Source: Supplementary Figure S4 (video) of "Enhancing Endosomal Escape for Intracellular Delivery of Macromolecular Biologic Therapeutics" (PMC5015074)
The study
The authors use a split-GFP assay in living human cell lines to measure how much of a peptide cargo reaches the cytoplasm when it is linked to the TAT delivery peptide, and to compare delivery peptide designs.

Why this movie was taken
It follows peptide delivery over time under the microscope. Cells are H1299 human lung carcinoma cells (clone c#G3) stably expressing the large GFP fragment GFPβ1-10, which does not fluoresce alone. GFP fluorescence (shown in grey) can form only if the small fragment, GFPβ11, meets it. Top panel: control, GFPβ11 peptide plus TAT peptide added together but not joined. Bottom panel: GFPβ11-TAT, the two joined in one peptide. Zeiss fluorescence microscope; imaging runs from 15 to 140 min after peptide addition, 75 frames (about 1.7 min apart if evenly spaced). The peptide dose for this movie is not stated in the text available; no clock or scale bar is visible in the frames seen.

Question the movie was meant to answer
Does GFP fluorescence in the cells change over time after each peptide treatment, and if so when and in which cells?

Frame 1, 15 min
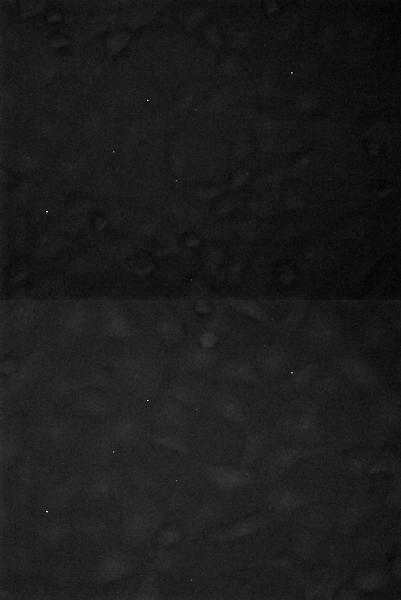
These H1299 lung carcinoma cells carry GFPβ1-10, an incomplete barrel that stays dark until the GFPβ11 strand fills its gap and the chromophore matures. In other work, cationic TAT binds negatively charged cell-surface glycans and is taken up largely by macropinocytosis, and most of the cargo stays trapped in endosomes. Because GFPβ1-10 should lie outside those vesicles, fluorescence reports escaped peptide rather than total uptake, and it lags behind escape while the barrel assembles and matures. The experiment asks whether GFPβ11 must be physically joined to TAT, or whether TAT alongside it can open a route inside.

At 15 min, the cells have little completed GFP. Control cells are barely distinguishable from background, some showing only as dim outlines. Several cells given GFPβ11-TAT already have a weak, diffuse glow through the cell body, as expected for a soluble cytosolic protein, and one rounded cell is slightly brighter. This could be early complementation, but the surrounding background is also higher and there is no pre-peptide frame, so autofluorescence or a baseline offset remains possible. The sharp bright specks sit at matching positions in both panels, so they are camera artefacts, not peptide-filled endosomes. Only a continued rise within cells would establish delivery.

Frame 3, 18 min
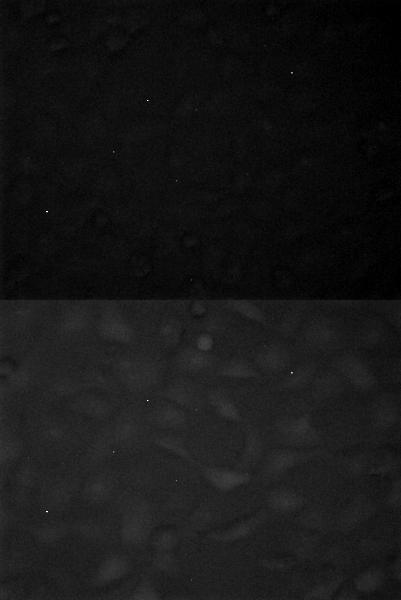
Cells given GFPβ11-TAT are probably beginning to accumulate completed GFP. Several spread and spindle-shaped cells stand out a little more from their surroundings at 18 min than at 15 min, with the gain building gradually through the interval. Because contrast within the panel increased, a uniform offset alone is a weaker explanation, though the change is still small. The glow remains diffuse, fitting soluble GFP in the cytosol rather than peptide held in vesicles. Given the time needed for strand binding and chromophore maturation, this signal would report peptide that escaped earlier. The rounded cell still looks relatively bright, perhaps simply because it is thicker.

Control cells show no gain. Their whole field darkens abruptly after 17 min and their outlines fade with it, too uniformly to be a cellular response. Those shadowed rims, noted earlier, were therefore probably stray light rather than GFP, so comparing raw brightness between panels would be misleading.

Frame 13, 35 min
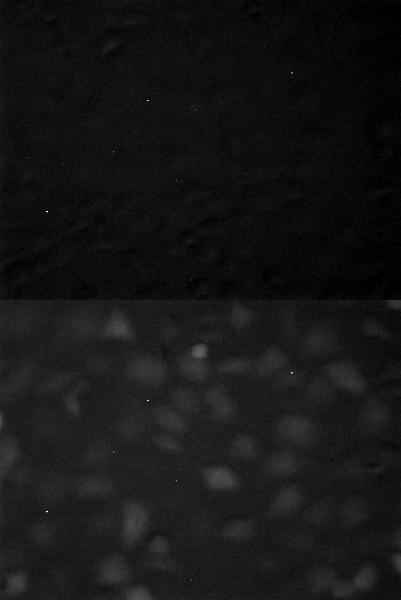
Cells given GFPβ11-TAT are accumulating completed GFP, the continued rise needed to support delivery. Between 18 and 35 min many cells brighten gradually while the space between them stays flat or darkens slightly, so a baseline offset cannot explain the gain. The glow fills cell bodies without visible puncta, as expected if escaped peptide completes GFPβ1-10 in the cytosol. Cells differ in brightness, perhaps through unequal uptake, escape or GFPβ1-10 expression.

Several treated cells also contract. The tapered cell below the central gap loses its long process by about 27–30 min and becomes a compact oval; a spindle-shaped cell below it shortens, and the curved cell beside the gap rounds by 35 min. Contraction thickens cells and concentrates their GFP, inflating apparent brightness, but broad cells that change little also brighten. Peptide stress or imaging conditions could cause it.

Control cells shift faintly in outline but gain no diffuse glow, so unlinked TAT produces no detectable complementation so far.

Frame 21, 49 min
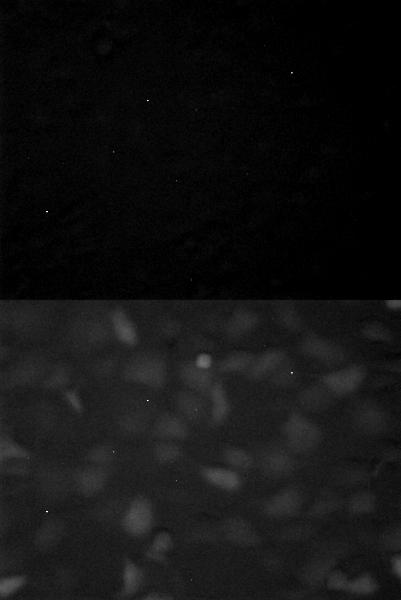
Cells given GFPβ11-TAT keep accumulating completed GFP, but more slowly. Corrected for background, the field's glow rises only about 15% between 35 and 49 min, after more than doubling between 18 and 35 min. Slower escape, falling supply of peptide or GFPβ1-10, or bleaching could explain this. The glow fills cell bodies without puncta, as expected of soluble GFP.

The cells also remodel. The oval cell below the central gap starts to taper again by about 42–44 min and points toward the upper left by 47 min. A rounded cell near the lower edge stretches into a narrow wedge, and the cell at the upper edge of the gap, beneath the bright round cell, becomes a slender, curved strip. The curved cell that had rounded at the gap's side stays compact and moves into the gap toward the oval cell. The oval cell's renewed protrusion, probably actin-driven, makes its contraction look like a reversible phase of motility rather than lasting peptide damage. The bright round cell shifts slightly but neither spreads nor divides, leaving mitosis, poor attachment or death possible.

Control cells still show no diffuse glow; their whole field darkens abruptly at 49 min, probably a change in stray light.

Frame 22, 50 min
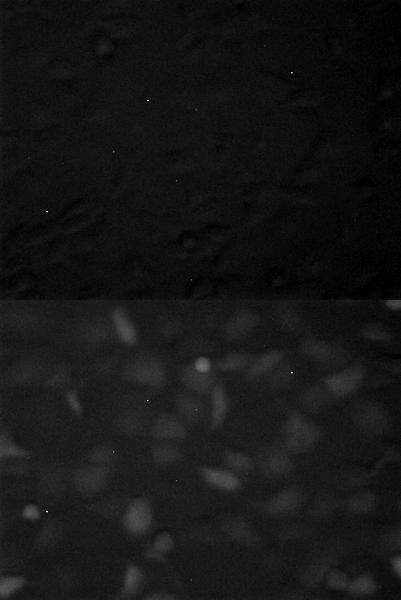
Cells given GFPβ11-TAT keep their diffuse GFP, with no clear further gain over this single step. The main change is a compact, bright round cell near the lower left, where only dark background lay at 49 min. An attached cell would be unlikely to round up and brighten this much in under two minutes, and no spread cell disappears from that spot, so it is probably a loose cell that drifted or settled into view. Its sudden brightness should not be read as a burst of peptide escape, and it could include autofluorescence if the cell is dying. The earlier round cell shifts again, fitting weak attachment, while two neighbours near the lower right become rounder and more distinct from each other.

Control cells regain faint shadowed outlines as their whole field lightens abruptly, supporting stray light. These outlines show that cells are still present, so the absent glow reflects a lack of detectable complementation rather than an empty field.

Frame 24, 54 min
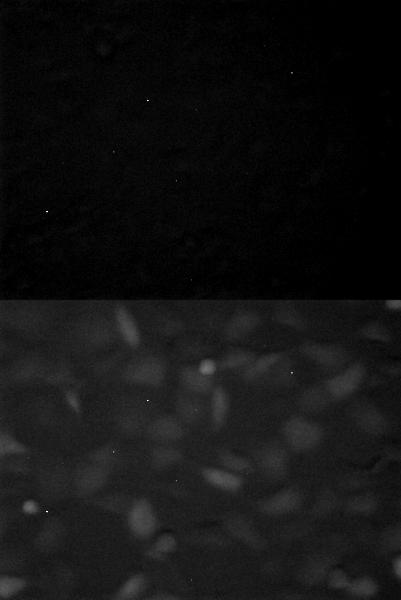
Cells given GFPβ11-TAT keep their completed GFP while continuing to change shape, with no convincing further gain over these four minutes. The curved strip beside the central gap becomes a straighter, shorter spindle, the broad angular cell to its right rounds its outline, and the wedge at the lower edge leans and lengthens. Such gradual, uncoordinated changes suit ordinary cortical and adhesion remodelling better than a shared toxic response. The glow stays diffuse throughout, so moving cells redistribute soluble GFP without revealing vesicles.

The round cell that appeared at 50 min remains, shifting only slightly, so it probably settled or is loosely held rather than drifting freely past. The upper round cell also shifts without spreading.

Control cells remain without diffuse glow, and their outlines nearly vanish at 54 min as the field darkens. Shadowed edges sharpen beside some treated cells, so stray light probably affects that panel too and small brightness changes there deserve caution.

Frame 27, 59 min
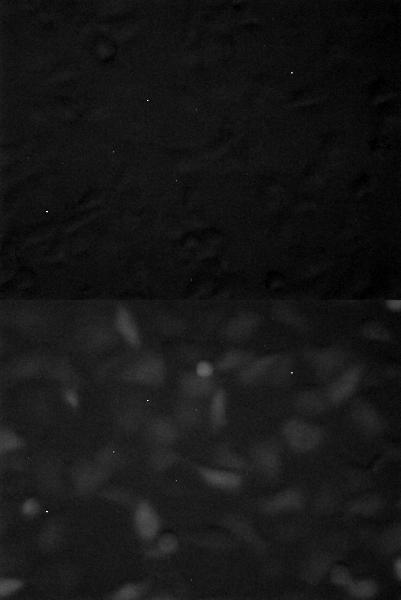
Cells given GFPβ11-TAT keep their completed GFP and continue to remodel, with no clear gain in fluorescence over these five minutes. The oval cell below the central gap draws out a longer point toward the upper left, while the small, thin cell near the left side pulls in its lower tail and becomes compact. Extension in one cell alongside retraction in another again suits individual cytoskeletal and adhesion changes better than a shared toxic response. Two cells near the lower edge now look rounder with darker rims, which may mean they are loosening their attachment or rounding for mitosis, though stray light also sharpens these rims.

The round cell that arrived at 50 min loses about a quarter of its peak brightness after 54 min but little of its summed signal, and it widens slightly while staying nearly in place. It may be starting to flatten onto the dish; leakage, photobleaching or a shift out of focus could add to this. Its brightness remains a poor measure of delivery.

Control cells become outlined again as stray light flickers, still without diffuse glow.

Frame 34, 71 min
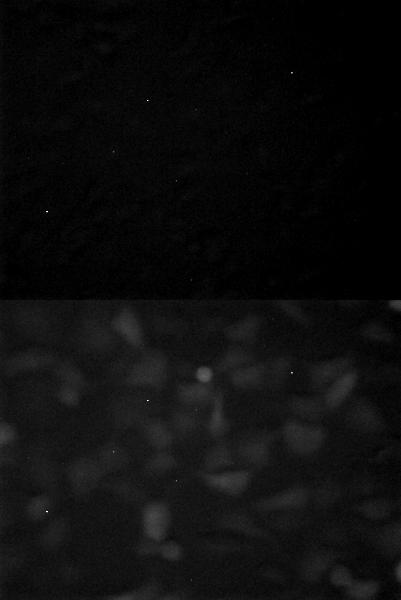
GFP completed in the GFPβ11-TAT cells persists without a clear further gain, and several bright, compact cells dim as they broaden. The small cell near the left side that had pulled in its tail widens into a soft blob, and the upper spindle opens into a wedge. This fits spreading, which thins a cell and weakens the signal from the same GFP, though stray light also falls and photobleaching could contribute. A plateau is possible, but slow new complementation could still be offset by these losses.

Remodelling stays uncoordinated: the pointed cell below the central gap shortens its tip, its oval neighbour becomes blunt-ended, and the strip above narrows upward over a broader foot. The round cell that arrived at 50 min spreads: from 59 to 71 min its area nearly doubles while its peak brightness halves, about what thinning would do to a fixed amount of GFP. A loose cell attaching to the dish would behave this way, which argues against a dying one, although leakage or focus drift could contribute. The upper round cell stays compact.

Control cells gain no diffuse glow, even as their stray-light outlines almost vanish.

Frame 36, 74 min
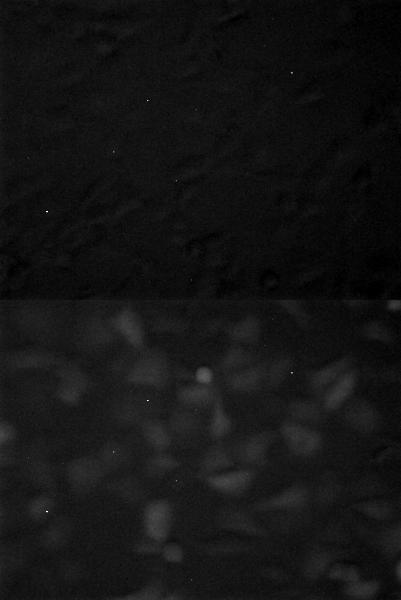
One GFPβ11-TAT cell near the lower right, the upper member of the pair that rounded earlier, probably divides. It is a compact disc at 71 min, elongates at 72 min and by 74 min is pinched into two adjoining bodies of nearly equal size and brightness, whose combined glow roughly matches the disc before. Rounding, elongation and an equal split within about three minutes fit anaphase and cytokinesis better than spreading or blebbing, although no DNA marker confirms it.

The other treated cells hold their completed GFP, with no fluorescence gain that stands apart from the background. The narrow cell beside the central gap keeps its thin upper process while its foot becomes fuller, so soluble GFP probably shifts with the cytoplasm as the cell body moves. The broad cell to its right becomes more angular. The upper round cell still neither spreads nor divides.

Control cells regain faint, shadowed outlines gradually as their field lightens, yet their bodies do not fill with glow. At 74 min, unlinked TAT still produces no detectable complementation.

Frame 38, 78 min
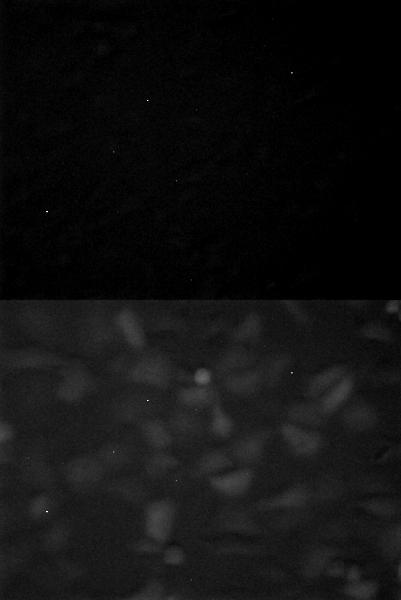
The GFPβ11-TAT cell near the lower right that pinched in two at 74 min now consists of two separate, similar-sized bodies, with a clear gap between them by 76–78 min. Two matching products from one rounded cell fit completed cytokinesis, with GFP shared between the daughters. Blebbing would more likely give several unequal lobes, though resolution leaves it possible, and stray-light shading adds dark edges here. Its lower neighbour stays a compact body.

Elsewhere the treated cells keep their diffuse GFP. The narrow cell beside the central gap thins its upper process while its foot stays full, as if cytoplasm is gathering there. Cells and the gaps between them lighten together by 78 min, so this is no evidence of new complementation.

Control cells lose their faint outlines as stray light falls, leaving no diffuse glow.

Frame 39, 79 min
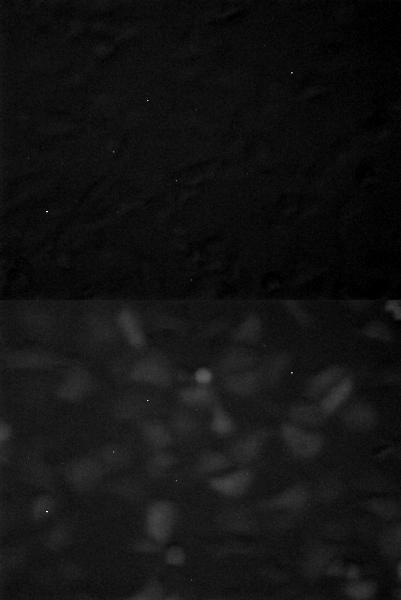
The GFPβ11-TAT cells keep their completed GFP, with no measurable new complementation over this single step. The diffuse glow stays in the same cell bodies, and the narrow cell beside the central gap holds its thin upper process and full foot. Little real change is expected in under two minutes, since most of these cells crawl gradually.

The two bodies near the lower right remain apart as their dark edges soften with the shading, so the split is real rather than a shadow, and division stays the best reading. The upper round cell shifts only slightly and stays round, as expected if it is loosely attached. The cell that arrived near the lower left at 50 min stays broad and soft, as a cell that has settled and spread should.

Control cells become outlined again as their field lightens abruptly, with shaded edges but no filled bodies. Cells are still there, and unlinked TAT still yields no detectable GFP at 79 min.

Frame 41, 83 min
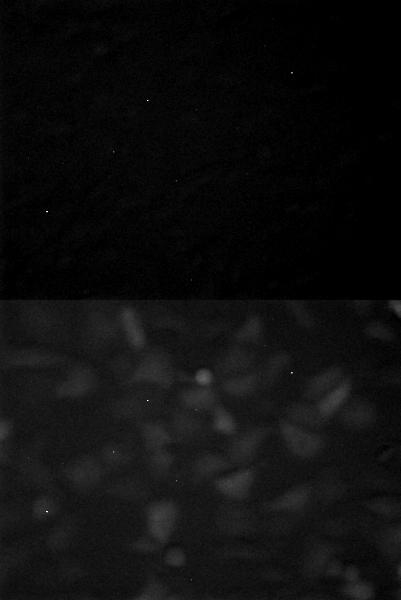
The GFPβ11-TAT cells keep their completed GFP and go on reshaping, with no fluorescence gain that stands apart from their surroundings over these four minutes. The pointed cell below the central gap draws in its left tip and squares up into a triangle, while the large compact cell near the lower edge narrows at its base into a wedge. These gradual, differently directed changes probably reflect local shifts in actin protrusion and adhesion. The glow stays diffuse as the bodies change shape, as expected of soluble GFP carried with the cytoplasm.

The two probable daughters near the lower right stay distinct, with no further fragmentation; one moves against the neighbour below. That supports division over progressive blebbing. The upper round cell stays compact, and the cell that settled near the lower left stays spread.

Control cells nearly vanish as their field darkens abruptly between 81 and 83 min. No filled bodies emerge, so unlinked TAT still yields no detectable complementation, though about a fifth of the control field falls to the image's black floor, where a weak glow would not register.

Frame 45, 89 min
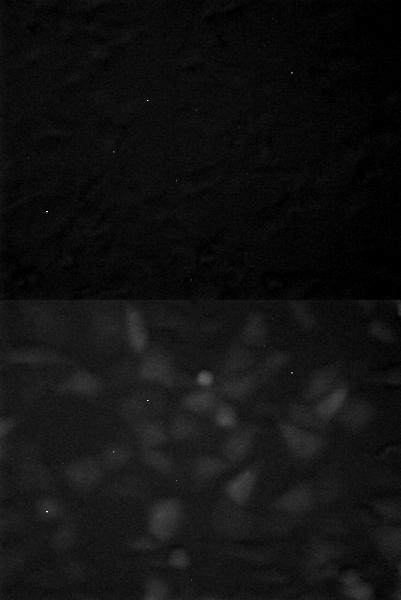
The GFPβ11-TAT cells hold their completed GFP and keep remodelling, with no gain that stands apart from their surroundings over these six minutes. The triangular cell below the central gap steadily pulls in its left corner and becomes an upright teardrop with a narrow upper end, so its long axis turns. Loss of adhesion on one side with contraction toward the other would probably do this. Beside the gap, the narrow cell finally draws its thin upper process into the foot and becomes compact, in keeping with the gathering of cytoplasm noted earlier. The large wedge near the lower edge rounds its base again, so that narrowing was reversible. The glow stays diffuse throughout.

Of the two probable daughters near the lower right, the left one broadens and dims, as a daughter flattening back onto the dish would, while the right one presses against its neighbour. Neither fragments. The upper round cell stays compact.

Control cells regain faint outlines abruptly by 84 min as stray light rises, still without filled bodies.

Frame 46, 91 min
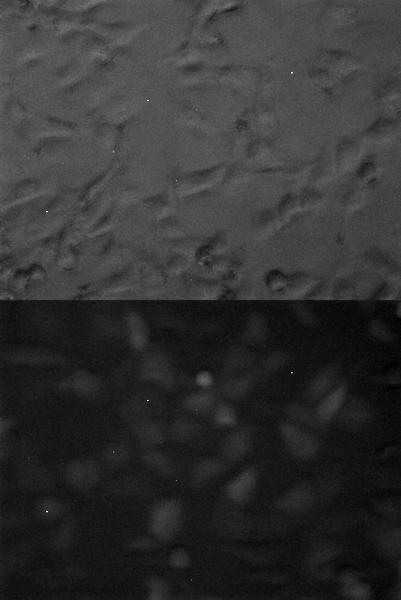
The control cells are revealed as a well-attached population, but they have not made GFP. Between 89 and 91 min their field lightens abruptly, including the spaces between cells, and the cells appear as shaded relief with one dark and one light edge. Complementation is too slow to do this and would fill cell bodies, so transmitted stray light is the likely cause. Most control cells are elongated and spread, with thin processes, and a few near the lower edge are rounded or lumpy. The missing signal is therefore not explained by cell loss or general detachment, although this bright background could hide a very weak glow.

The GFPβ11-TAT cells keep their completed GFP, with no detectable gain. Their background darkens slightly while the diffuse bodies persist, supporting fluorescence from the cells themselves. The compact cell beside the central gap becomes slightly more angular, perhaps beginning to protrude again; the teardrop cell and the upper round cell barely change.

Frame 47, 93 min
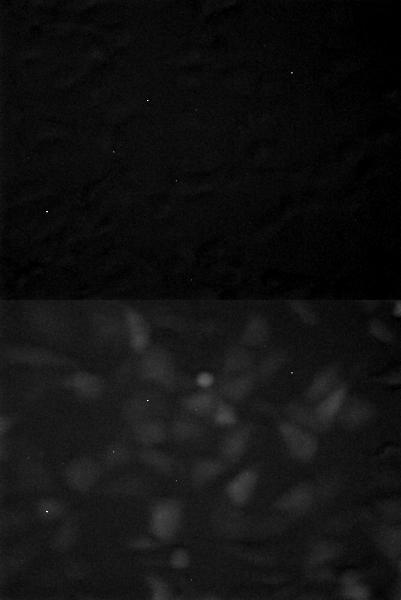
The control cells still contain no detectable completed GFP, and this frame largely settles the caveat raised at 91 min. Their field darkens abruptly within one step as stray light falls, and the shaded relief of the spread cells almost vanishes without leaving any filled bodies. GFP made in the cytosol should have remained visible against this darker background, as it does in the treated cells, so a weak glow hidden by the earlier brightness is now unlikely. Unlinked TAT therefore still gives no measurable delivery of GFPβ11, although amounts below the camera's sensitivity cannot be excluded.

The GFPβ11-TAT cells keep their diffuse GFP. They look slightly brighter, but the spaces between them lighten too, so this is not evidence of new peptide escape. The large rounded cell near the lower edge becomes slightly more angular, while the teardrop cell and the upper round cell hardly change, as expected over under two minutes of slow crawling.

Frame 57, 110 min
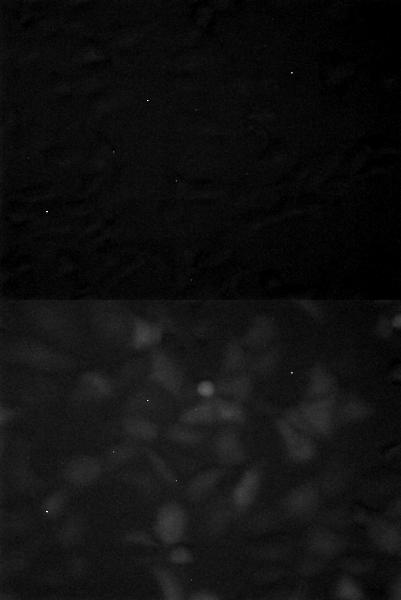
The GFPβ11-TAT cells retain their completed GFP while several spread, and no general rise shows that new complementation is outpacing dilution or loss. Just below the upper round cell, two neighbours flatten into broad, adjoining bodies, and the brighter one dims. To the right of the central gap, a bright spindle also widens into a dim, angular sheet by about 105 min. Spreading puts the same soluble GFP into a thinner layer, though photobleaching may contribute.

Shape changes remain uncoordinated: the teardrop cell becomes a slender spindle, a cell to its left draws out into a thin diagonal strip, and a long cell near the upper left shortens into a compact triangle. This suits individual actin-driven remodelling and motility better than shared toxicity. The upper round cell flattens briefly around 101 min, then rounds again, so it does not settle into lasting spreading.

Control cells still show faint edges without filled bodies, so unlinked TAT produces no detectable complementation at 110 min.

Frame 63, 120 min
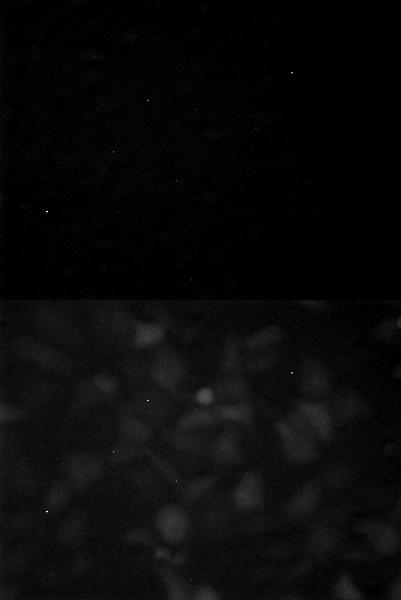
One small GFPβ11-TAT cell, just below the large rounded cell near the lower edge, breaks into two unequal bodies. It is a single compact disc at 110 min, flattens at 111 min and is split by 113 min, and the pieces remain apart at 120 min after stray light has fallen, so shading alone does not explain them. At 116 min the left piece holds about three times the glow of the right. Fragmentation or large blebs of a dying cell are therefore somewhat more likely than division, which usually gives two similar daughters, but a rounded cell that flattens and then parts in two could also be an unequal or failed division.

Its neighbours keep intact, diffuse GFP and move independently, giving no sign of shared toxicity. The slender former teardrop cell broadens into a triangle, while a blurred cell above and to the right of the upper round cell narrows into a diagonal spindle. No general fluorescence gain appears.

Control outlines vanish abruptly between 116 and 118 min without revealing filled bodies. About two fifths of that field then sits at the image's black floor, so a weak glow could be lost there; the outlined, less dark frames up to 116 min, also unfilled, are the better evidence.

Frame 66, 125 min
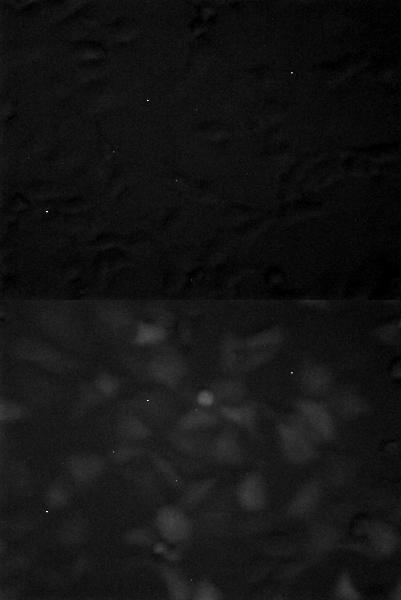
The GFPβ11-TAT cells keep their completed GFP while individual cells go on reshaping, with no gain beyond the lightening shared by the spaces between them over these five minutes. To the right of the central gap, two adjoining broad cells become more distinct as the cleft between them sharpens, perhaps as their overlapping edges retract. A compact cell nearer the lower edge narrows into an upright oval, and the brighter cell just below the upper round cell tapers into a wedge. These small, independent changes again suit local actin and adhesion remodelling, with soluble GFP following the cytoplasm.

The lobed cell below the large rounded one keeps its unequal pieces, which shift and draw closer without clear further fragmentation. Persistence without re-spreading still favours blebbing or death, though it is not proof. The upper round cell stays compact.

Control cells regain shaded outlines as stray light rises, but their bodies remain unfilled, so unlinked TAT still yields no detectable complementation at 125 min.

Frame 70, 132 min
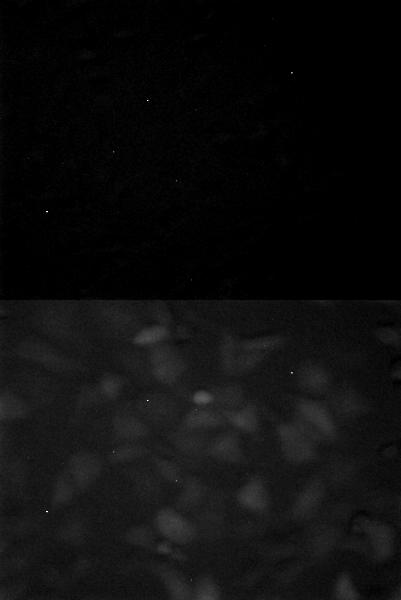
The GFPβ11-TAT cells keep their completed GFP while reshaping, and no general gain points to new complementation. The compact cell that had narrowed into an upright oval gradually pushes out its left side and becomes triangular, so that narrowing was reversible. To its left, a thin diagonal cell broadens into a dim, blurred body, as expected if spreading puts the same soluble GFP into a thinner layer. The bright cell near the upper left draws into a lens shape.

The upper round cell stays round until 130 min, then is a flattened oval by 132 min. It may be starting to spread or merely tilting on weak attachments; it flattened and re-rounded around 101 min, so one frame cannot show lasting adhesion. The lobed cell's smaller piece dims sharply while the larger stays compact, still favouring blebbing or death.

Control cells lose their outlines abruptly as stray light falls at 132 min. No filled bodies appear, but nearly half the field is now at the image's black floor, so this frame alone cannot rule out a faint glow; the outlined cells just before it were also unfilled.

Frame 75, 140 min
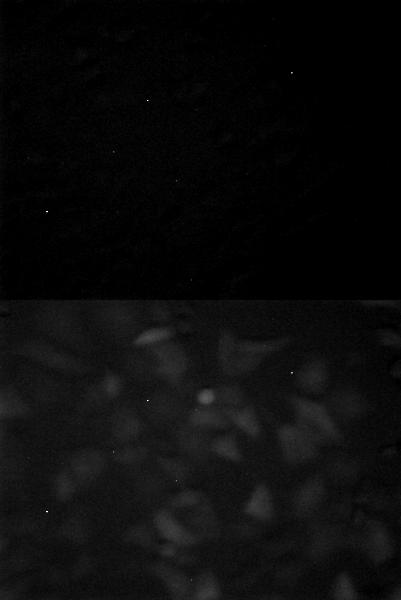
The GFPβ11-TAT cells end the movie with their completed GFP retained and no late general gain. Their glow rose most steeply up to about 35 min, more slowly to about 50 min, and has since slipped by roughly a tenth. Spreading and photobleaching could hide slow later complementation.

Near the lower edge, the large rounded cell narrows into a diagonal strip, while the dim cell above it gathers into an arc by 138 min, leaving a darker space between them. A thin sheet around that space could mean a neighbour is extending over or beside the strip, but one cell with a thinned centre is also possible. The triangular cell to the right draws up into a narrower wedge, so the remodelling machinery still works. The upper round cell is round again by 137 min, so its flattening at 132 min was not lasting spreading. The lobed cell's pieces dim and blur without recovering.

Control cells show relief briefly at 137 min as stray light rises, but never fill with glow; the darkest frames, such as this one, lose part of the field to black and add little. Detectable complementation therefore depended on joining GFPβ11 to TAT.

